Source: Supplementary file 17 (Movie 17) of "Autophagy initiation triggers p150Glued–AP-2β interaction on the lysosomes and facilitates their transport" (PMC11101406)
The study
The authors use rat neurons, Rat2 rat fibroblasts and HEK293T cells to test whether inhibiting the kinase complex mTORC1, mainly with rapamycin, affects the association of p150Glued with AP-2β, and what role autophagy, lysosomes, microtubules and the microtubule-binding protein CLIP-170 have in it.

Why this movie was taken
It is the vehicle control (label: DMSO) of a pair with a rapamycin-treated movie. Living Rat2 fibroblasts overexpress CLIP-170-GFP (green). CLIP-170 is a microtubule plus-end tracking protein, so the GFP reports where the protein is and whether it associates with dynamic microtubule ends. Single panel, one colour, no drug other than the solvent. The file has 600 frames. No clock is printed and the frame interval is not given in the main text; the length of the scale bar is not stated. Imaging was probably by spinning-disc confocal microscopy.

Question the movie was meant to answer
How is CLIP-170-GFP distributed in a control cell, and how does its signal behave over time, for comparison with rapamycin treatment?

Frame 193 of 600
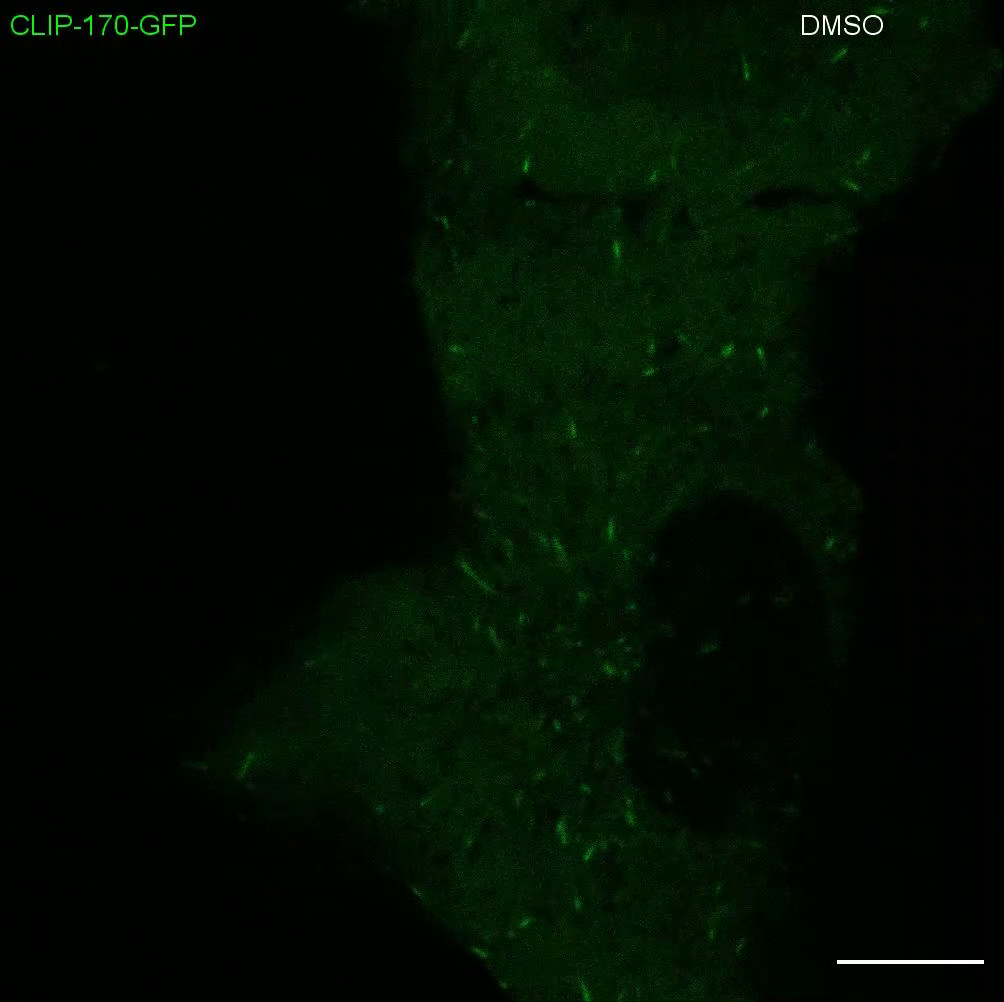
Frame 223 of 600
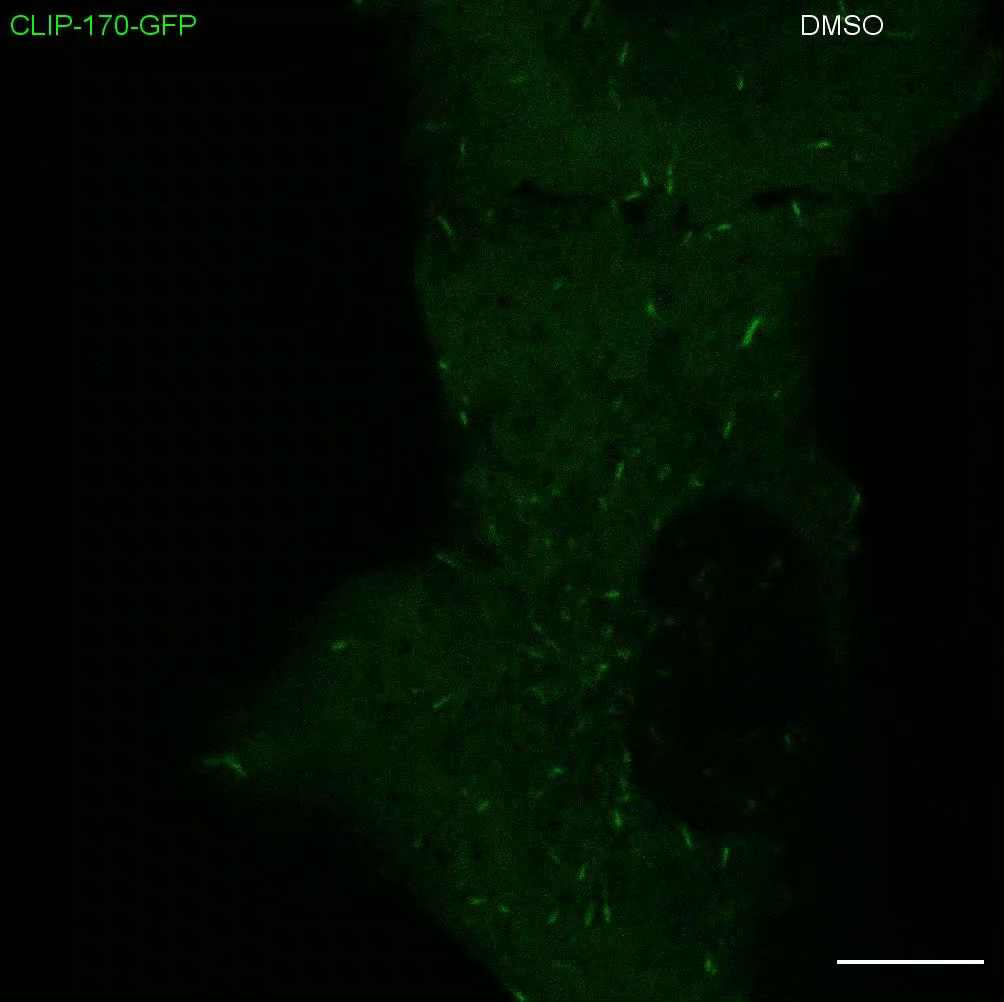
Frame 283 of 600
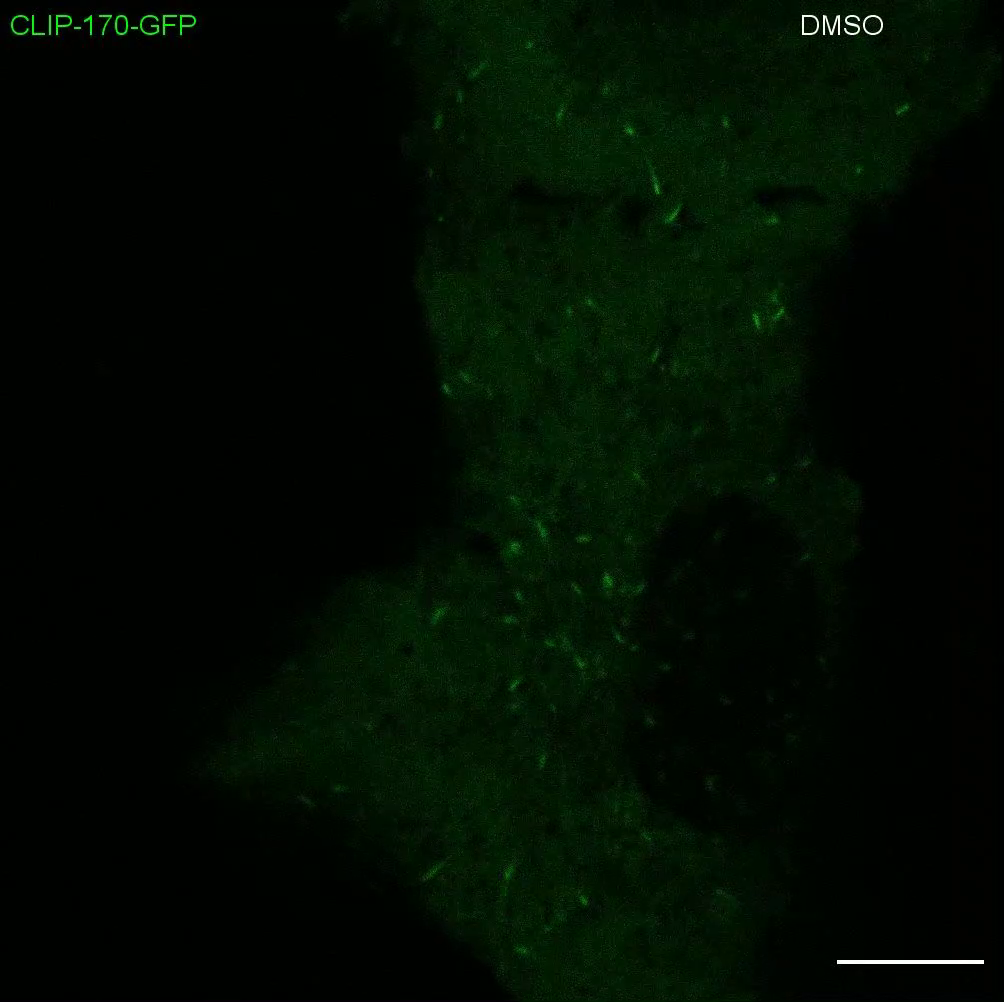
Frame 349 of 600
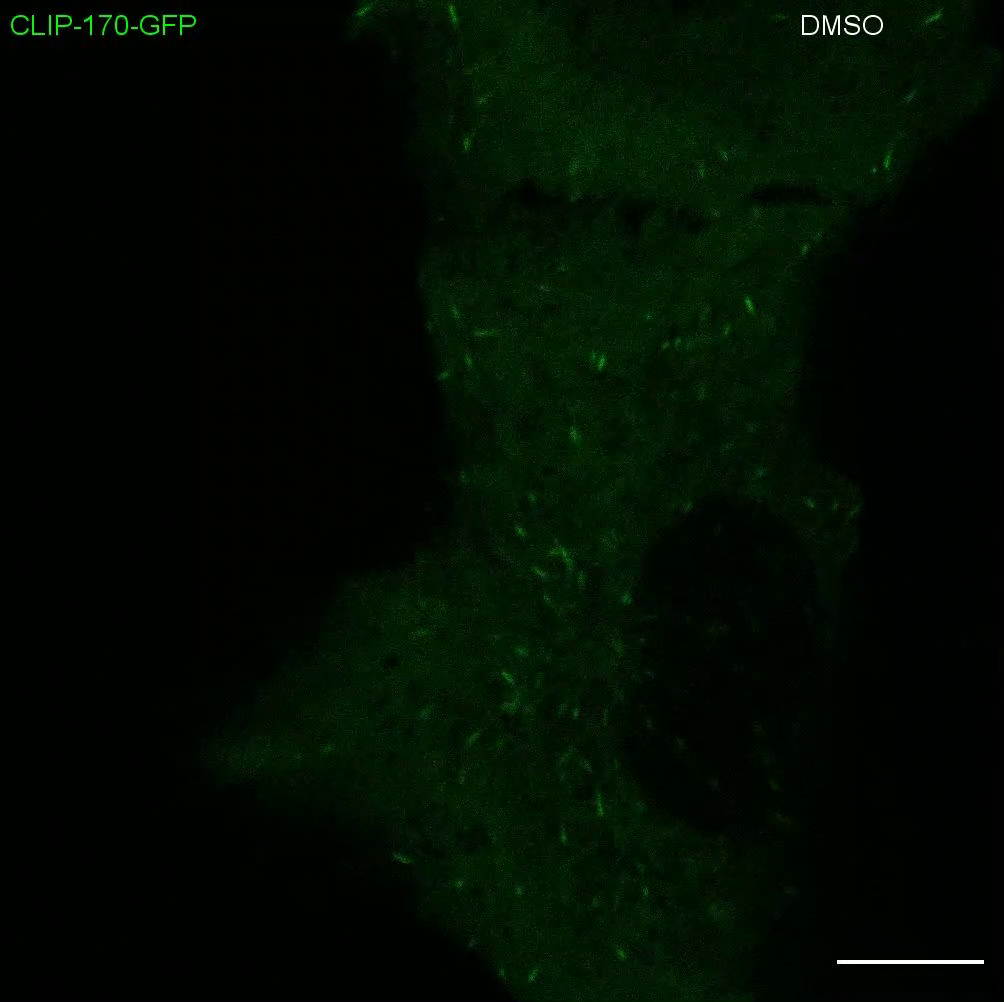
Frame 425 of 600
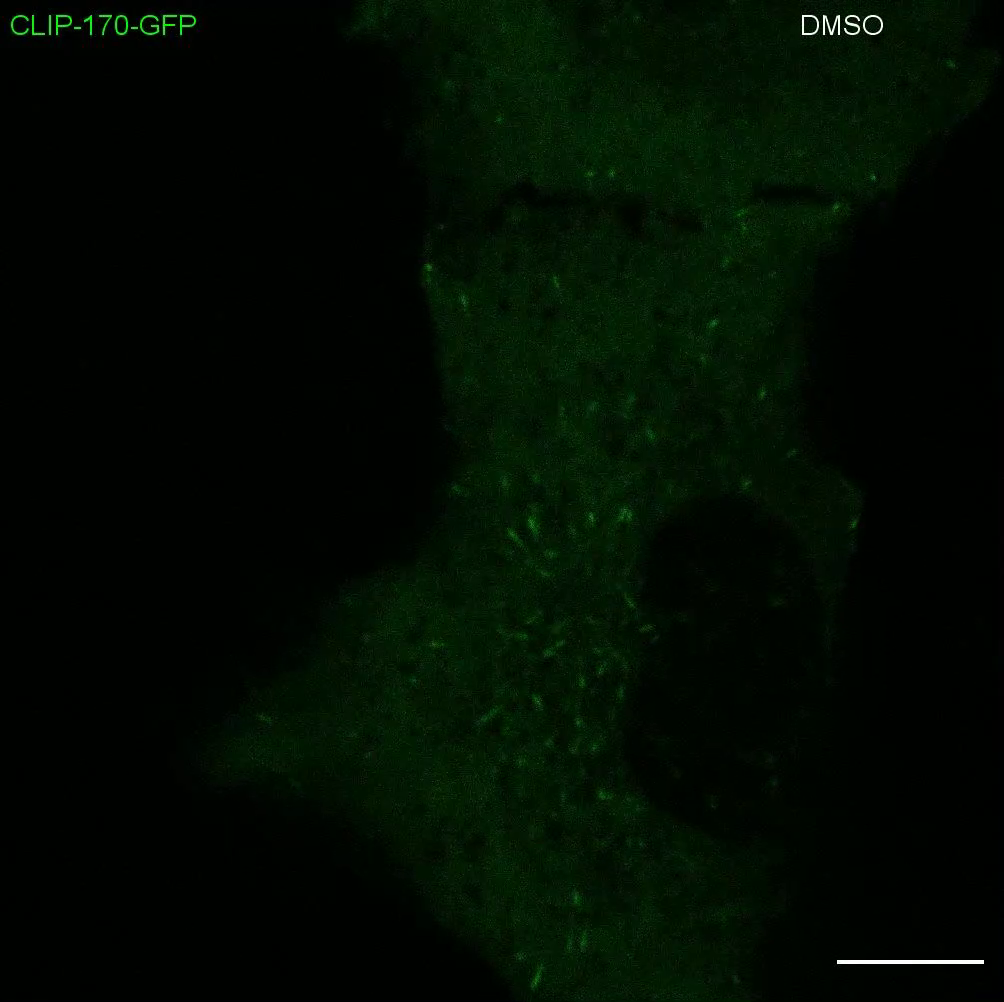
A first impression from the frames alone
Growing tips are lost from the periphery while the perinuclear supply persists. Seen: comets reach the protrusion tip often in frames 1-155, but later its outer part is mostly diffuse signal although comets still crowd beside the nucleus (425-462) and occupy the protrusion base (496-599). Inference: nucleation or rescue near the organizing centre continues, but tips travel a shorter distance before growth stops. This could reflect a rise in catastrophe frequency, slower growth at unchanged lifetime, or loss of peripheral stabilisation. A uniform bleach would not by itself choose the periphery, although dim comets in thin edges may fall below detection.

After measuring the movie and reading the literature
Growing microtubule ends fade cell-wide during filming
In this untreated fibroblast movie, detectable growing microtubule ends become fewer and travel shorter distances over three minutes, emptying a protrusion first but eventually thinning out beside the nucleus too, and all five movies tracked show a similar decline whose cause was not tested and may be the filming itself.

What speaks against the finding comes first: the supply of growing ends beside the nucleus does not persist. In this single cell field, moving CLIP-170-GFP comets within 10 um of the aster fall from 15 to 4 per frame, and runs starting there shorten from 1.69 to 1.05 um. By the last 45 s comet density is 31-45% of its early value at every distance. The impression of a steady supply comes from static spots.

The emptying of the one protrusion is real: 4.6 tracked comets per frame in the first 15 s, under 0.7 after frame 150. The periphery also leads in time. In frames 301-450 outer comets are retained half as well as inner ones, but this bias is gone at the end, when outer comets partly recover.

The decline is seen in 5 of 5 movies tracked, this one and four others, with 43-66% of tracks lost. Late outer bias appears in 2 of 2 EB3 asters but not here; mid-film bias appears here but is not resolved in either EB3 aster. A timing rule therefore cannot be claimed, and measured from the cell edge there is little bias at all.

Dimming was tested. Early frames dimmed by about as much as the comets actually fade keep at least 0.78 of inner and 0.95 of outer comets here, against 0.39 and 0.35 observed late. In the rapamycin and siCTRL movies strong dimming comes closer to the observed loss (99 vs 65 and 160 vs 133 tracks), so bleaching matters there. Focus cannot be tested without a stack: position, nuclear size and perinuclear texture are stable, yet comets over the nucleus vanish late, one nuclear edge softens and texture at the protrusion base weakens.

The cause is untested. My inference, about 45% likely, is that the repeated excitation (200 ms every 0.3 s) suppresses plus-end growth. The late partial recovery, the unchanged lifetime of the longest tracks and the inconsistent speed change count against a simple version. Varying light dose, or imaging again after darkness, with labelled tubulin and stacks would decide it.

The source paper shows this cell in Fig. S7 and the second control in Fig. S6, as all-frame projections with per-cell means; Fig. 3 has no comet dynamics. None shows change over filming time. The nearest paper opened reports light-induced mitotic delay. What remains here is mainly a caution: comet statistics from such films may not be steady over time.

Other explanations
1. Photobleaching below detection, about 20% as main cause, certainly contributes. For: comet amplitude drops, most in EB3 siCTRL (0.58-0.68 of early), where dimming to 0.5 leaves 160 tracks vs 133 observed; in the rapamycin movie 99 vs 65. So in those two movies it could explain much of the loss. Against: main 368 vs 182, CLIP DMSO 292 vs 153, EB3 DMSO 251 vs 154 even at 0.5; the matched inner/outer test above. The simulation raises thresholds and does not model noise or compression.
2. Focus drift, about 25% as main cause in this movie. For: comets over the nucleus vanish in the last 100 frames; left-edge diffuse signal falls 25.8 to 14.5; nuclear edge gradient falls 0.92 to 0.48 on one measure; organelle contrast rises mid-cell and falls at the protrusion base (0.039 to 0.031). Against: shift under 1 px, nuclear area within about 3%, tip position steady, top nuclear edge not blurred and perinuclear texture stable, tip diffuse signal 16.7 to 15.6. Not excluded without a stack.
3. Loss of peripheral stabilisation with intact central supply (the first reader's reading), about 5%. For: mid-film outer bias here, late bias in 2 of 2 EB3 asters. Against: central counts fall too (main to 0.39, EB3 to 0.50 and 0.58).
4. Drug or solvent effect, about 5%: the siCTRL and rapamycin movies also decline.

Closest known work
Opened: PMC10620154 (passages), strong 488 nm light prolongs mitosis in RPE1 cells and ascorbic acid prevents it. Same: blue-light harm to a microtubule-dependent process under green-fluorophore imaging. Left over here: a fall in interphase plus-end tracks and run length within 3 min, whose light dependence is untested.
Not opened, search openings only: PMC8718804 (blue light alters PC3 motility); PMC6698575 (zonal microtubule growth in 3T3 cells); PMC4418738 (drug-induced catastrophes increase the tip-to-border distance in astrocytes).
Eight searches in the open-access collection turned up no title or opening reporting comet run length against filming time; full texts were not screened, so this is a weak negative.

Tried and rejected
Repeated frames: none. Lateral drift: under 1 px. Uniform bleaching as the whole cause in the main movie: matched dimming insufficient. Raw detection counts: contain static texture, replaced by moving tracks. The tracker does find the obvious early comets and their radial aster. A first tracking run returned nothing and was rerun. Speeds in dim EB3 movies rise through likely false links and are not relied on. Births by radius fall least in the outermost bin (33 to 23 beyond 24 um), against a simple 'outermost lost most' rule.

